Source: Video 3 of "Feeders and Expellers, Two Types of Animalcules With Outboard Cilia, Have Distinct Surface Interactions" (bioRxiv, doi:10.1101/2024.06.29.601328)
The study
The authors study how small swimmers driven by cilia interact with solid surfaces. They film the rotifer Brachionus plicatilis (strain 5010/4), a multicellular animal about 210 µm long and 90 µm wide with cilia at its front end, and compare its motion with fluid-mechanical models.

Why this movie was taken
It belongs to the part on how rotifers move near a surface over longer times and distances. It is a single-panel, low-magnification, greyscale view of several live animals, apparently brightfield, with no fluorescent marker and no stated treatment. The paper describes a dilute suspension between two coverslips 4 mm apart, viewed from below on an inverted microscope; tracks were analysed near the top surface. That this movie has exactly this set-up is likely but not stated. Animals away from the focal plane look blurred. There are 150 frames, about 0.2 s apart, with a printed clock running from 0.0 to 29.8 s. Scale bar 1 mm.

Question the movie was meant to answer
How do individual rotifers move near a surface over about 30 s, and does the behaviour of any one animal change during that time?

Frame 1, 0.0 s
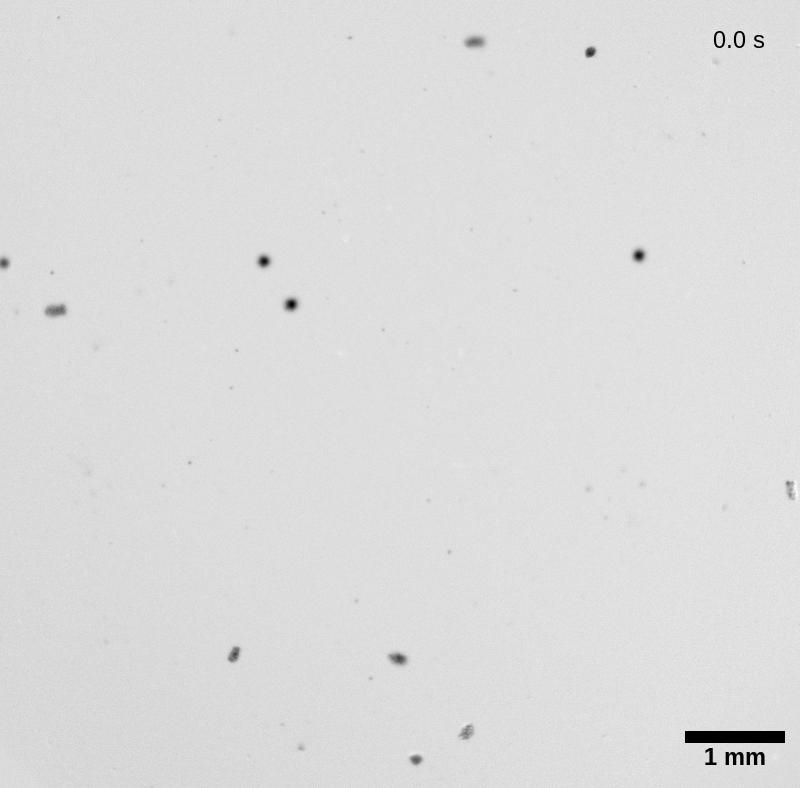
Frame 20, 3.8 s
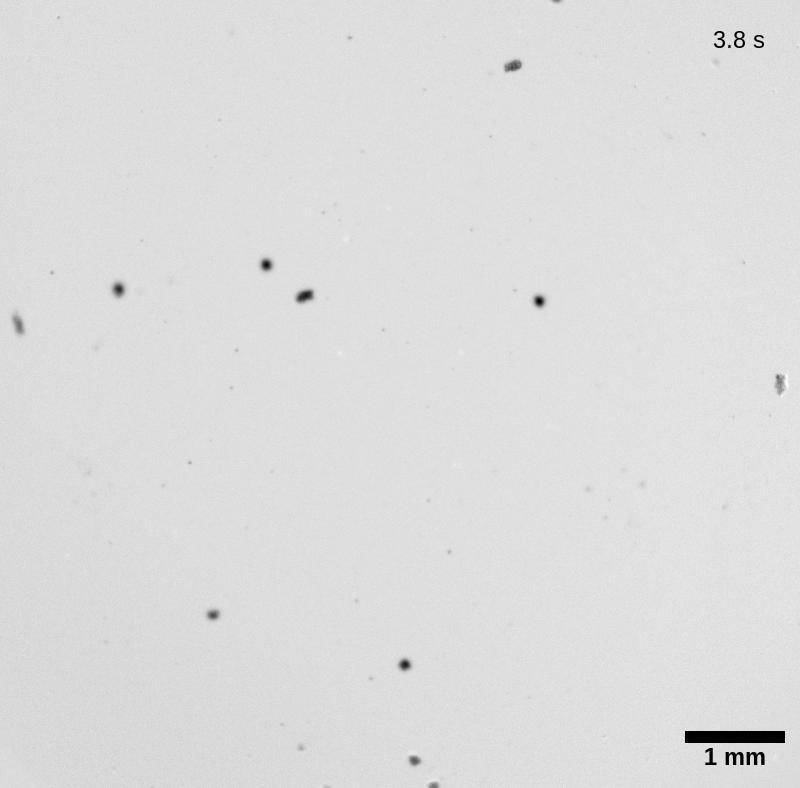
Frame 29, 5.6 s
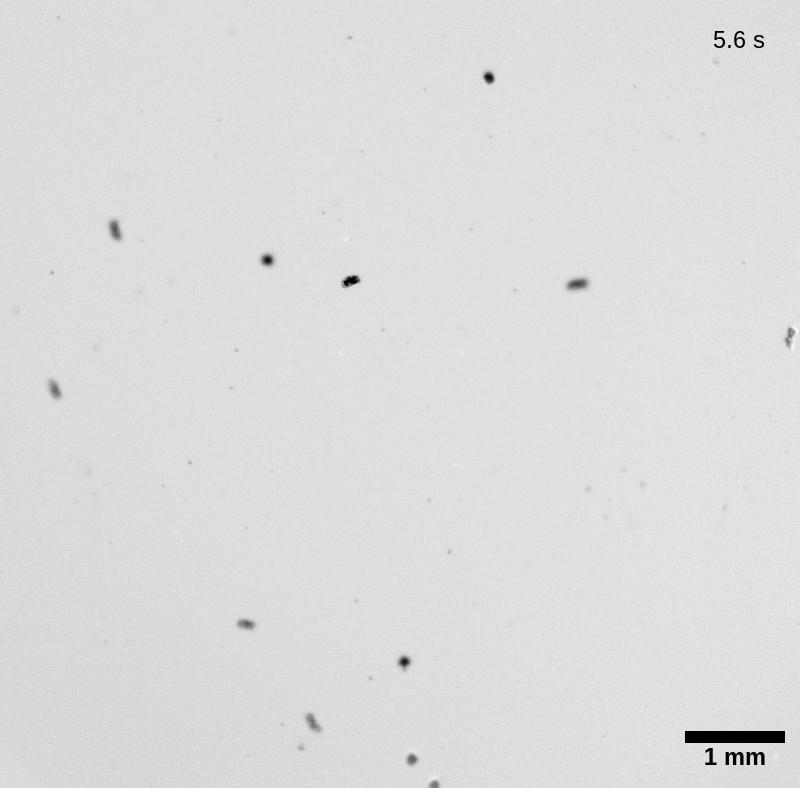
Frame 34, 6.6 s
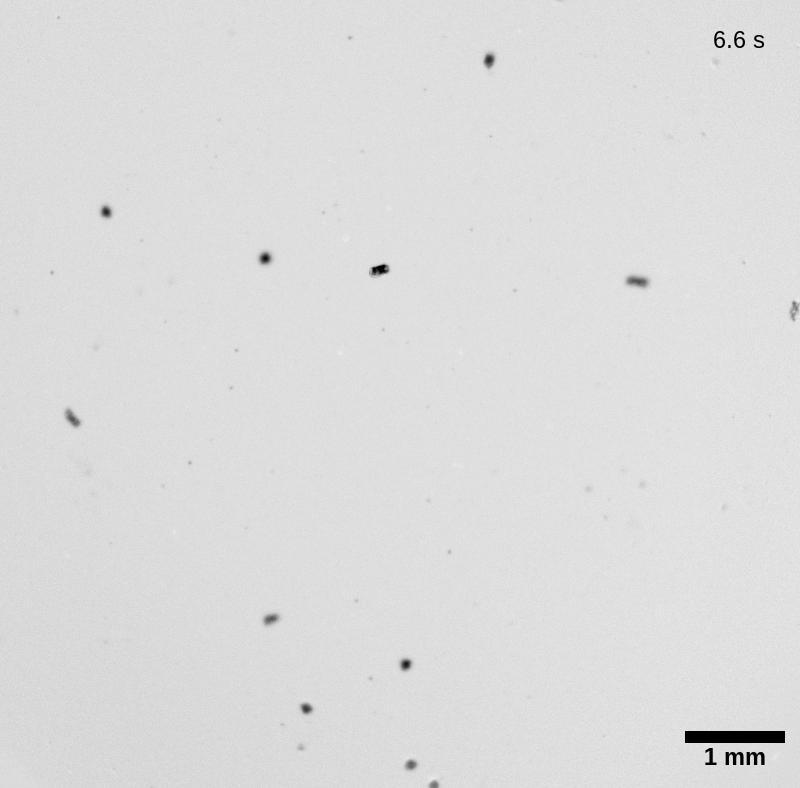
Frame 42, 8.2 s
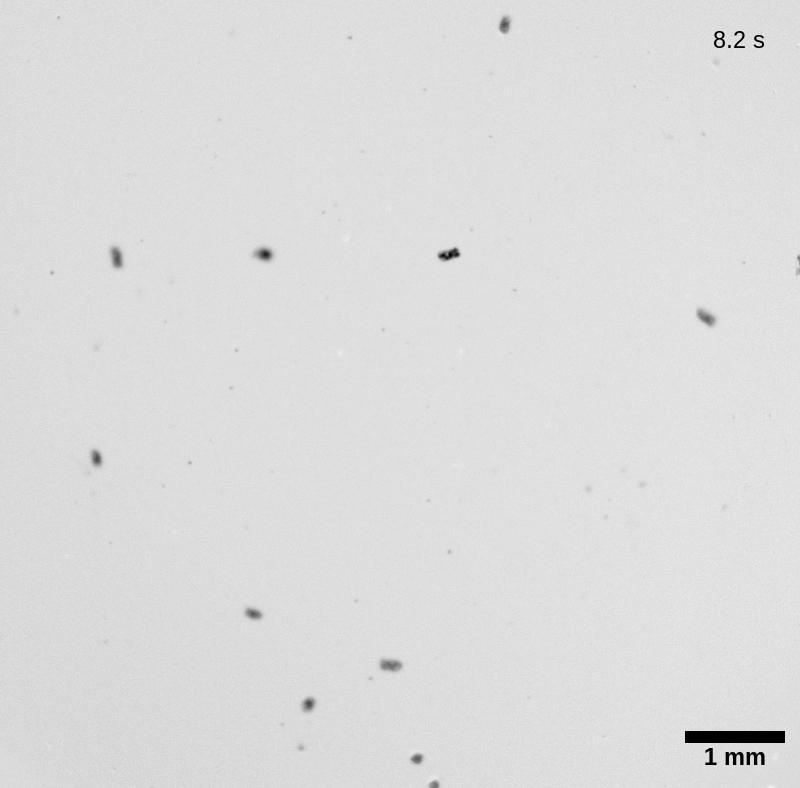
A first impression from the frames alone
Upright rotifers drift in loops of both senses, possibly revealing which surface they face. In the displayed view, the bottom-edge holder keeps one rotational sense (counterclockwise) through about three loops, and the first central holder makes about one smaller loop in the same sense. The left-edge holder makes most of a 0.1 mm loop the other way (clockwise) from about 20.4 to 27.2 s, and the mid-left one traces a short clockwise arc. The notes mention the loops but not their handedness. Inference: if corona chirality fixes the spin about the body axis, a tilted upright animal facing one coverslip would circle oppositely, in the image, to one facing the other. Loop sense could then tell which surface holds each animal. Alternatively, spin can reverse or drift sense depends on tilt. Displacements are only a few pixels.

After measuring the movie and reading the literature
One upright rotifer spins opposite to the others
Of ten rotifers seen standing on end in this movie, nine turn counterclockwise about their long axis and one turns clockwise in both of its rests, perhaps because it faces the other way, but the movie cannot show which way it faces or which surface holds it.

The test that would decide the surface question, knowing independently which way each animal faces, cannot be run on these movies. What can be tested is whether upright animals really turn in two senses.

They do. When a swimming rotifer meets a surface it turns upright, sticks and spins. The bottom-edge animal drifts in about 2.9 counterclockwise loops with a 4.9 s period, and the upper central one in about 0.8 of a loop in the same sense. A static speck tracked the same way wanders 1-2 µm, against loops of 60-120 µm. The two clockwise paths alone do not beat a sign-flip null, so I measured rotation of the body image itself. The method recovered a synthetic rotation and the visible spin in Video 2 at this movie's resolution.

Of 14 near-round upright bouts in ten animals, 12 bouts of nine animals are counterclockwise and two bouts of one animal are clockwise. That animal is both the 'mid-left' and the 'left-edge' holder, tracked without a gap. One counterclockwise animal is weak; without it the count is eight to one.

Some measurements went the other way. Path sense disagrees with body spin in three of 14 bouts. The second-moment body axis gives the wrong sign in both clockwise bouts, where the outline is almost round. Two stationary but tilted animals show no clear spin.

The trapped animal in Video 2 also spins and circles counterclockwise, and the authors say such views are from below with the animal facing away. Their stated ~5 s spin period matches the clearest loop. The loops are therefore best read as body spin of a slightly tilted animal.

Why one differs is inference from a single animal. It probably faces the viewer, either corona-down on the lower glass or held by its foot to the upper; Brachionus is described as attaching with its pedal gland. In the second case spin sense would report facing, not surface. True reversal in one individual remains possible. Image sharpness does not separate it from the others, and depth of field is unknown.

The paper reports the spin; I found no handedness in its text, its supplied PDF or Figs 1-4. A Chlamydomonas mutant shows a similar bias with rare exceptions on one surface, and circling sense is already used to infer rotation in bacteria. This is a new, single-animal case of a known kind.

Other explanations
The first two are versions of opposite facing and sum to 65%.
1. Opposite coverslip, corona down, 4 mm away (about 35%). For: simple geometry. Against: no extra blur, though deep depth of field would hide it.
2. Foot-held to the same surface, corona down (about 30%). For: same sharpness; Brachionus is described as attaching with the pedal gland. Against: no foot is resolved, and it arrives and leaves swimming within seconds like the others. If true, spin sense reports facing, not surface.
3. Truly reversed body-fixed spin in one individual (about 23%). For: both its bouts are CW; rare opposite rotators on one surface are known in a Chlamydomonas mutant. Against: none of the 4 animals with two scored bouts switches sense.
4. Tracking, shading or drift artefact (about 7%). For: CW paths alone are not significant, and moment axes disagree in sign. Against: outline spin passes controls, shuffling, half splits and centring changes.
5. Not considered, e.g. local flow (about 5%).
Identity swap, or two separate CW animals: excluded by continuous tracking.

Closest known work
Nearest: the source preprint 10.1101/2024.06.29.601328 (opened): same spin and period in the same animal. Left as new: the handedness count and the one opposite spinner.
PMC12053360 (opened; Chlamydomonas uni1): 44 of 46 live cells beneath a coverslip rotate CCW and 2 CW. Same: strong bias with rare exceptions. Differs: flat rotation of a one-flagellum mutant; the exceptions are on the same surface.
PMC7834020 (opened; H. pylori): circling sense near a known surface is used to infer propeller rotation. Same logic in reverse; no upright trapping.
PMC10121490 (passages opened; B. koreanus, B. plicatilis complex): helical swimming and pedal-gland attachment; no handedness passage found.
PMC8187229 (passages opened): simulated ciliated swimmers spin about their axis; no rotifer passage found.
PMC12473341 (passages opened; B. plicatilis with BPA): small circular swimming at high dose; no surface spin.
PMC7017328 (opened; Stentor): no match to rotifer or handedness terms.
PMC5335560 (abstract only, not opened): sperm-bound mouse eggs rotate mostly CCW.

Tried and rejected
Centroid path sense alone: only 3 bouts (tr9, tr13 f94-126, tr16 f1-40) beat the block sign-flip null at p<0.05, and neither CW bout does. Second-moment body axis: follows the loop in tr9, tr16 and the long tr17 bout, wrong or uninformative in near-round bouts including both tr19 bouts. Sharpness as depth gauge: no separation. Search for strongly blurred moving animals: residuals include halos and static dirt, not decisive. Edge relief as depth sign: tr19 lacks the bright inner halo of several edge holders, but other animals at the left edge also lack it. Run curvature as a surface cue: mixed signs among CCW animals. Spin handedness of the free swimmer in Video 1: viewed only, not measured. Ten searches found no handedness report for trapped rotifers, but they match only titles and abstracts of open papers. An earlier draft miscounted CCW bouts as 14; the correct figure is 12 CCW and 2 CW.

